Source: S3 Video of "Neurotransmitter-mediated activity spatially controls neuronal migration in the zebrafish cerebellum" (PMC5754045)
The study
The authors image live, sedated zebrafish embryos to follow tegmental hindbrain nuclei neurons (THNs) migrating through the developing cerebellum, and test whether neuronal activity and neurotransmitters affect this migration.

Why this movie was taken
It is part of the basic description of calcium in THNs, with no drug or optogenetic treatment described. Embryos (older than 28 hpf) express two markers in THNs through the atoh1a-driven Gal4/UAS system. Top panel ("Calcium", green): membrane-targeted GCaMP6s, brighter when calcium rises. Middle ("ratio"): GCaMP6s in each frame relative to the subsequent frame; white means a high difference, blue a low one. Bottom ("PM", red): FyntagRFP-T, marking the plasma membrane as a control for position shifts. Single confocal plane, 436 ms per frame; the excerpt comes from a continuous 30 min recording. Printed clock in min:s, 21:28 to 21:39. Scale bar 10 µm. The cell's front and rear are not labelled in the two frames seen.

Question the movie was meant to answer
Does calcium change in a THN during this period, and if so, when and where in the cell?

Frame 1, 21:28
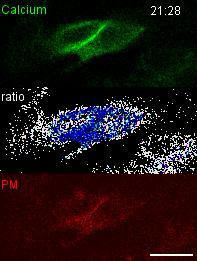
Tegmental hindbrain nuclei neurons are born in the atoh1a-expressing upper rhombic lip, cross the developing cerebellum to the midbrain-hindbrain boundary, then follow it ventrally (PMC6132429). In migrating neurons generally, calcium enters through voltage- or transmitter-gated channels or leaves internal stores, and brief rises can tune actomyosin contraction, adhesion and microtubules, and so speed and direction. This recording asks whether such rises occur in an untreated THN, and whether they fill the cell or stay local. GCaMP6s is tethered to membrane, so it reports calcium mainly just beneath it, while FyntagRFP-T shows whether a brightness change is merely membrane moving through the focal plane.

At the moment the THNs appear to be at calcium baseline. Two elongated profiles, together about 20 µm long, lie pressed against each other, probably two neighbouring neurons. Their brightest GCaMP6s line, the oblique border between them, also appears in FyntagRFP-T, so it most likely reflects two apposed membranes rather than a calcium hotspot. A thin process, barely visible in either marker, leaves the underside of the pair. The ratio is low along the membrane-rich parts of both profiles, so calcium hardly differs from the neighbouring frame. The white speckle in the dim interiors and surroundings is probably noise from dividing weak signals. One frame cannot establish either cell's absolute calcium level or its direction of travel.

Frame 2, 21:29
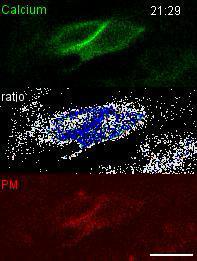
The THNs stay at calcium baseline over this second, with entry and release probably balanced by the pumps that return calcium to the stores or out of the cell. GCaMP6s keeps the same pattern along the shared border and outer membranes, and the ratio remains low there. Its scattered high values still sit in the dim interiors and at the edges, with no coherent patch in either neuron.

GCaMP6s generally takes a second or more to dim after a transient, so a sizeable rise should have spanned several frames. A small or very local rise, or one outside this plane, could still be missed. FyntagRFP-T traces the same border, and slightly more of the tapered outline, without a clear shift. That is expected, since migrating neurons typically advance only micrometres to tens of micrometres per hour. This steady state gives a reference for judging later changes.

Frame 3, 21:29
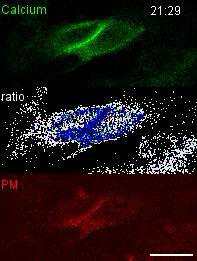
The THNs remain at calcium baseline, with no sign that channels or stores have released enough calcium to outpace its removal. GCaMP6s keeps its distribution along the shared border, the outer membranes and the tapered tip. The ratio stays low along the membrane-rich border, and at the tip a few intermediate values give way to low ones. That change is no larger than the flicker elsewhere, so it is not evidence of a local transient.

The tip is worth watching because in other migrating neurons calcium signals can begin in the leading process, although here we do not know whether it is front or rear. FyntagRFP-T looks fainter around the tip but holds its position along the border, which fits noise in a weak signal better than membrane retraction. The dim labelled tissue nearby likewise shows only scattered high ratios, so it gives no sign of a calcium rise shared with neighbours.

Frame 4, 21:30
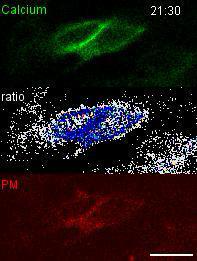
The THNs still hold calcium at baseline, so about 1.3 s have now passed without a detectable transient in either neuron. GCaMP6s keeps its pattern along the shared border and outer membranes, and the ratio stays low there. High values remain scattered through the dim interiors and along the edges, without gathering into a patch that would suggest local channel opening or store release.

At the tapered tip GCaMP6s looks slightly crisper, but FyntagRFP-T also outlines the tip more clearly than a moment ago. A change shared by both markers points to membrane in the focal plane, or to noise, rather than to calcium. The return of the FyntagRFP-T outline also supports the earlier reading that its fading was not retraction. Both cells keep their shape and contact, so any contraction or adhesion turnover driving migration is too slow or too small to show here.

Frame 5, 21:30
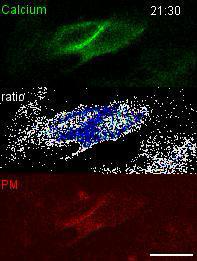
The right-hand THN, the one with the tapered tip, remains at calcium baseline. Its interior looks a little hazier in GCaMP6s and carries more intermediate and high ratios, but its brightness is no greater than at the start of the recording, so this fits noise in a weak signal better than channels opening or stores releasing calcium. The neighbouring neuron and the shared border hold steady as well.

The tapered tip is dimmer in GCaMP6s than a moment ago, back to a level it has already shown, while FyntagRFP-T still outlines it. The inner part of the thin process beneath the pair is slightly clearer in both markers, which points to membrane lying a little better in the focal plane rather than to calcium. Neither cell body shifts detectably, so movement of the whole tissue is not needed to explain these small changes. A sustained rise would have to appear as brighter GCaMP6s while FyntagRFP-T held steady.

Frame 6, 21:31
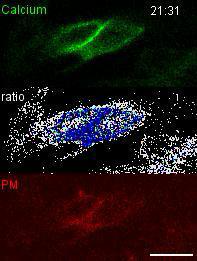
The right-hand THN stays at baseline, with entry and release still matched by removal. GCaMP6s marks its outer membrane and tapered tip, its interior is dark, and the small differences from half a second ago lie within the scatter of earlier frames. A sizeable transient would probably have lingered, because GCaMP6s sheds calcium slowly compared with one frame. FyntagRFP-T draws the shared border less continuously, but with the same overall strength, so the contact between the two neurons has not visibly changed.

The ratio is low along the membranes, with scattered high values in the interiors. High values along the right-hand cell's upper edge follow dim membrane, where noise or very slight movement would suffice. The thin process beneath the pair remains faint in both markers, with only a broken line of high specks that matches no GCaMP6s gain. Neither neuron yet shows a calcium rise.

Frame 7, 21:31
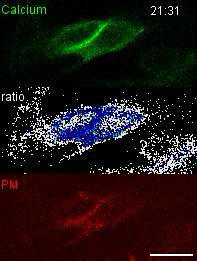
The THNs stay at calcium baseline, with GCaMP6s keeping the same pattern along the shared border, the outer membranes and the tapered tip. Both interiors remain dark, and FyntagRFP-T draws the shared border as a crisp, continuous line, so membrane in this plane is well placed to report a rise if one occurred.

The right-hand cell shows somewhat more high ratios in its interior and a thin run of them along its lower membrane, while the border stays low. A weak rise beneath that membrane would look like this. However, dim interiors and cell edges have flickered throughout, and GCaMP6s does not brighten along that membrane beyond its usual scatter. Channel opening or store release is therefore not shown; a real rise should give brighter GCaMP6s without a matching FyntagRFP-T change.

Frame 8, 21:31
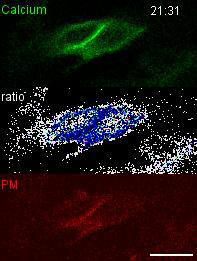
The THNs are still at calcium baseline, and the rise that the last frame left open in the right-hand cell has not appeared. GCaMP6s does not brighten along that cell's lower membrane or in its interior, and most of the membrane now gives low ratios, with high values confined to its dim outer rim. The earlier run there was therefore probably edge noise or slight movement rather than channels opening.

Intermediate ratios are a little more common at the outer end of the left-hand neuron and near the tapered tip, but they are scattered and not matched by a local GCaMP6s gain. FyntagRFP-T keeps the shared border in place while the fainter membranes around it vary. About three seconds without a sustained change suggests that calcium entry and removal remain balanced in this plane, although a transient confined to a few pixels would be lost in this flicker.

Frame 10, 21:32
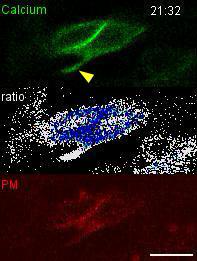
A calcium transient has begun in the thin process beneath the pair, which seems to join the right-hand THN. Half a second ago the process was still at baseline. GCaMP6s now brightens about sixfold along its outer part within one 436 ms frame, and the ratio forms a solid high patch there. FyntagRFP-T already traced this part faintly and shows no matching gain, so the rise reflects calcium rather than membrane moving into focus.

The rise is strongest in the outer half of the process and much weaker toward the junction with the cell body, where GCaMP6s is only just above its earlier level and the ratio is intermediate. That gradient suggests calcium entered or was released first in the process, away from the body. Such speed suggests channels opening or a burst of store release; the movie cannot separate them. The shared border, the tapered tip and the neighbouring neuron stay at baseline. Whether this process leads or trails is still unknown.

Because the patch appears together with the brightening, the ratio evidently marks a rise relative to the preceding frame.

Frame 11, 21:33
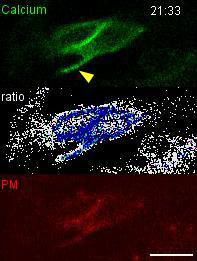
The calcium rise in the THN's thin process is still growing and is spreading toward the cell body. GCaMP6s brightens a little more in the outer part, much more in the inner part, and clearly at the junction, which lagged half a second ago. The process is now bright along its whole length, with the steepest part of the rise over at its outer end. Calcium diffusing inward, channels opening successively along the membrane, or release from store to store would all give this order.

The ratio over the outer process has dropped from a solid high patch to mostly low values, because the step from the last frame is now small there. High values persist at the outer end and along the edges. FyntagRFP-T also traces the process more clearly, so a slight shift into focus adds to the brightness, but it gains far less than GCaMP6s has since baseline. The tapered tip looks crisper in both markers, again pointing to focus, and the interior of the cell body and the neighbouring neuron show no rise.

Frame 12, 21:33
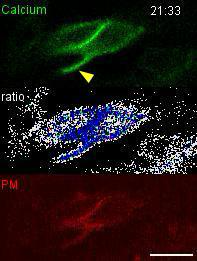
The THN's thin process reaches its highest calcium signal about 0.9 s after the abrupt onset. GCaMP6s in the outer part is now nearly an order of magnitude above its earlier level, and the inner part and the junction, which started later, have caught up. The transient is therefore a one-frame jump in the outer process followed by a slower inward spread, rather than a simultaneous rise along the whole structure.

The ratio is low along almost all of the process, as expected once the steps between frames become small. FyntagRFP-T is also stronger along the process than before the event, so a better focused membrane probably contributes, but it cannot account for a GCaMP6s gain this large. At the base of the right-hand cell, just beyond the junction, GCaMP6s is slightly brighter along the lower membrane. The rest of that cell, the shared border and the neighbouring neuron stay at baseline, so the signal remains concentrated in the process.

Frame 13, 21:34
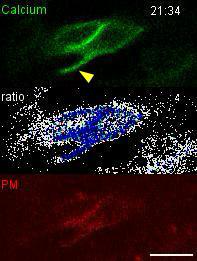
Calcium has now spread from the thin process into the base of the right-hand THN, about 1.3 s after the abrupt onset. GCaMP6s at the junction is at its highest, and the cell's lower membrane just beyond it is about 40% brighter than before the event, forming one continuous bright line with the process. FyntagRFP-T at the junction and along this membrane does not strengthen to match, so calcium beneath the membrane is a better explanation than focus. The delay behind the outer process suggests diffusion or regenerative spread toward the body, and the continuity supports the right-hand cell as owner of the process.

In the process itself GCaMP6s is still high but has slipped slightly from its peak. The ratio is low there and along the base, where the change is modest compared with the first jump. The far side of the cell, its tapered tip, the shared border and the neighbouring neuron show no matching gain, so the spread reaches only the membrane nearest the junction.

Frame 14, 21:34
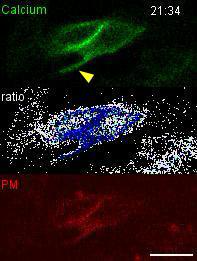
The THN's thin process is now losing its calcium signal quickly, about 1.7 s after the abrupt rise. GCaMP6s in the outer part falls by nearly half in one frame, the steepest step of the decline so far, while the inner part falls less and the junction with the cell body hardly at all. FyntagRFP-T holds steady in the inner part and is clearer near the cell body, so removal by pumps, with entry or release now reduced, explains the fall there; in the outer part FyntagRFP-T fades as well, so a slight loss of focus probably adds to it.

The ratio does not flag this fall: it turns low or blank where the process dims, just as it does where nothing changes, so it reveals rises better than declines. Along the lower membrane of the right-hand cell GCaMP6s remains above its level before the event, although weaker than half a second ago next to the junction. Calcium thus clears first where it rose first. High ratios in the cell's dim interior are not matched by GCaMP6s there.

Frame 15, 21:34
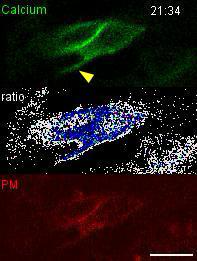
The THN's thin process keeps losing calcium signal about 2.2 s after the rise, but more slowly, while the right-hand cell's base stays raised. GCaMP6s falls a little further in the outer part, where FyntagRFP-T is steady, so removal by pumps fits better than loss of focus. The junction is still clearly above its earlier level.

Along the lower membrane of the right-hand cell, GCaMP6s is brighter again, now also several micrometres beyond the junction, where it is about half as bright again as before the event. A thin, nearly unbroken line of high ratios follows this edge. FyntagRFP-T does not strengthen there and the cells as a whole do not shift, so this probably marks calcium spreading beneath that membrane, although a very small bulge of the edge could give a similar rim. The tapered tip dims in GCaMP6s, the interior is unchanged and the neighbouring neuron shows no gain, so the spread still follows only the membrane continuous with the process.

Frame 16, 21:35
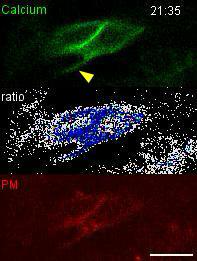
The THN's thin process keeps clearing its calcium, about 2.6 s after the abrupt rise, with roughly a third of the peak rise left in its outer part. GCaMP6s dims further there, while FyntagRFP-T still traces the process as a faint line, slightly more continuous than half a second ago. Loss of focus alone therefore explains this step poorly, and removal by pumps, with little new entry or release, explains it better, although the FyntagRFP-T signal is noisy.

The ratio stays low near the junction with the cell body but breaks into scattered high values toward the outer end. That is probably noise returning as the signal weakens, because a second rise should brighten GCaMP6s. At the base of the right-hand cell, GCaMP6s remains raised at the junction and along the nearby lower membrane, without a matching FyntagRFP-T gain. Calcium there is outlasting the rise in the outer process, as expected if it arrived later or is cleared more slowly. The neighbouring neuron and the rest of the right-hand cell remain at baseline.

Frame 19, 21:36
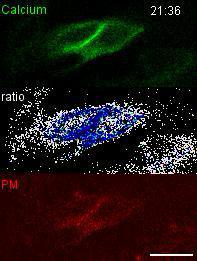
The THN's thin process has returned almost to its calcium baseline about 4 s after the abrupt rise, completing a transient that jumped within one frame, peaked about a second later and then declined, steeply at first and more gradually afterwards. GCaMP6s has dimmed stepwise along the process until only a faint trace remains beyond the junction with the cell body, and its low-ratio strip breaks into scattered specks, as expected when a weak signal sinks into noise.

FyntagRFP-T still faintly traces the process at the level it had before the event, so the fading is better explained by calcium removal than by retraction. Pumps probably cleared the calcium, with slow unbinding from GCaMP6s setting part of the pace.

The junction is also back near its earlier level, but the adjoining lower membrane of the right-hand cell stays somewhat brighter than before. Calcium there may be clearing more slowly, or the edge may sit slightly differently. The neighbouring neuron showed no rise. Neither neuron visibly moves in response, but any effect on cytoskeleton or adhesion could take longer than these seconds.

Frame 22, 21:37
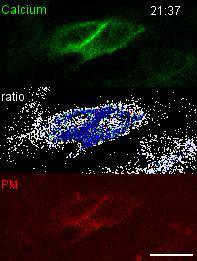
The THN's thin process stays at calcium baseline about 5 s after the abrupt rise, with no second transient, so the event looks like a single episode of entry or release rather than the start of rapid repetitive activity, at least over this short window. GCaMP6s leaves only a faint stub beyond the junction with the cell body, and the ratio there is reduced to a few scattered high specks.

FyntagRFP-T now faintly traces the process farther outward than GCaMP6s does. This strengthens the case that the process is still present and has cleared its calcium, including in its outer part.

The lower end of the shared border blurs in GCaMP6s, probably from a slight focus shift. A few raised ratio values near the tapered tip lack matching GCaMP6s brightening, so they fit flicker. The right-hand cell's lower membrane beside the junction is still modestly brighter than before the event, with FyntagRFP-T there rising in one stretch too, so residual calcium and a small change of position cannot be separated. The rest of both cell bodies is at baseline and neither neuron visibly advances.

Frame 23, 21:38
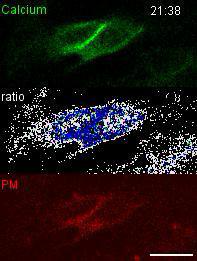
The THN's thin process remains at calcium baseline about 6 s after the abrupt rise, with no second transient, so entry and release there are again balanced by removal. GCaMP6s shows only the short stub beyond the junction with the cell body, and the ratio along the process is a few scattered specks. FyntagRFP-T traces the outer process less clearly than before, but that marker has varied this much throughout, so retraction is not indicated.

The right-hand cell's interior holds more high ratios, yet GCaMP6s stays dark there, so they fit noise in a weak signal rather than store release. The raised values near the tapered tip have gone within about a second without any GCaMP6s gain, confirming them as flicker. The tip and shared border are sharper in GCaMP6s, probably from refocusing. Neither neuron advances visibly, so any effect of this local transient on migration cannot be judged over these seconds.

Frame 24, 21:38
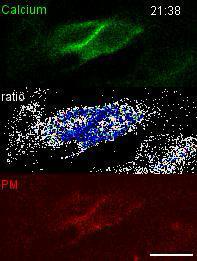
The THN's thin process holds its calcium baseline more than 6 s after the abrupt rise, so removal still matches any entry or release, and no second transient has started. GCaMP6s shows only the short stub at the junction with the cell body. The short run of high ratio specks along the process lies on almost no GCaMP6s signal, unlike the solid patch that marked the onset.

In the right-hand cell, GCaMP6s is somewhat broader and brighter at the tapered tip and hazier inside. FyntagRFP-T also outlines the tip more clearly, and the ratio there stays a mix of low and scattered higher values. A slight focus shift explains this better than channels opening at the tip, although a weak rise could be hidden within it.

The dim labelled tissue nearby shows a few more low ratios along an oblique strand, probably membrane coming slightly into the plane rather than a shared calcium response. Both neurons keep their shape and contact.

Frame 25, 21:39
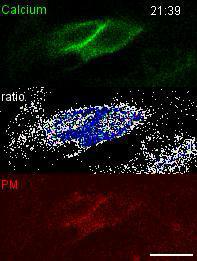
The THN's thin process ends the excerpt at calcium baseline, about 6.5 s after the abrupt rise. GCaMP6s shows a very faint trace beyond the junction, no brighter than before the event, and FyntagRFP-T traces the process there as well, while the ratio gives only a small cluster of specks. That fits a process still in place rather than renewed entry or release.

At the tapered tip of the right-hand cell, GCaMP6s narrows and dims together with FyntagRFP-T, which supports the earlier reading of a focus shift. The lower membrane near the junction remains slightly brighter than before the event without fading further, so a small lasting change in the position of that edge now seems at least as likely as calcium that has not cleared.

Over these 11 s, calcium rose detectably once, first in the process and then, more weakly, at the base of the right-hand cell, with no rise in its far part or in the neighbour. Such a signal could let a THN link events in one process to the nearby body, but the movie shows neither the calcium source nor any effect on migration.

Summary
The two apposed profiles, probably neighbouring THNs, keep calcium near baseline when entry and release are balanced by pumping out of the cytosol. From 21:28 to 21:31, GCaMP6s showed no rise separable from noise. At about 21:32, calcium rose abruptly, about sixfold in GCaMP6s within one 436 ms frame, in the outer part of a thin process roughly 7 µm long that joins the right-hand cell. Over the next second the signal grew to its peak at 21:33 and spread inward to the junction, then by 21:34, more weakly, along the adjoining lower membrane of the cell body. The process lost nearly half of its outer signal in one frame at 21:34, declined more slowly afterwards and was almost back to baseline by 21:36. No second transient followed by 21:39.

FyntagRFP-T already traced the process and did not brighten at onset, so the event is calcium rather than membrane entering focus. It strengthened modestly around the peak, so focus probably added to the brightness there. Pumps probably cleared the calcium, and slow unbinding from GCaMP6s probably lengthened the apparent decline. The far part of the right-hand cell and the neighbour showed no rise, and neither neuron visibly moved.

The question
Yes: calcium changes once, transiently, first in a thin process of a THN and then weakly at the base of its cell body. The 21:28 and 21:31 frames show the baseline. The onset at 21:32 appears as bright GCaMP6s and a solid high-ratio patch in the outer process, while the junction is only slightly raised. At 21:33 the whole process and the junction are bright, and at the first 21:34 frame the bright line continues about 40% above baseline onto the cell's lower membrane without a matching FyntagRFP-T gain. The ratio behaves as a comparison with the preceding frame: it flags the sudden rise, but low values cover both a steady signal and a fall. At 21:35 the process is dimming, and by 21:36 only a faint trace remains.

The movie answers when and where clearly for the process in this plane and these 11 s. It answers only partly for the whole cell: a single plane and a membrane-tethered reporter can miss events, front and rear are unlabelled, and the source of calcium and its effect on migration are not shown.

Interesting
1. The transient starts in the process and reaches the base of the cell body with a delay and much reduced size. I am fairly confident of this order, but part of the later brightness along the lower membrane persists to the end and may be a small shift of the edge. Diffusion, channel opening along the membrane or store release could carry it. Fast volumetric imaging with a cytosolic indicator, with stores or pumps blocked, would test this.

2. The outer process brightens within one frame, while the junction catches up over the next one or two. The first step may mean channels opening along the process or a very fast spread from one site. Confidence is low for what happens within that step, because 436 ms cannot resolve it. Imaging at 50 Hz or faster, with a voltage indicator and channel or store-release blockers, could separate these.

3. The closely apposed neighbour shows no coherent response, so contact alone may not share such signals. Confidence is moderate for this one event. The bright line running from process to right-hand cell body supports that cell as the owner; mosaic labelling would confirm it, and evoking local calcium rises during longer recordings would show whether neighbours ever respond together.

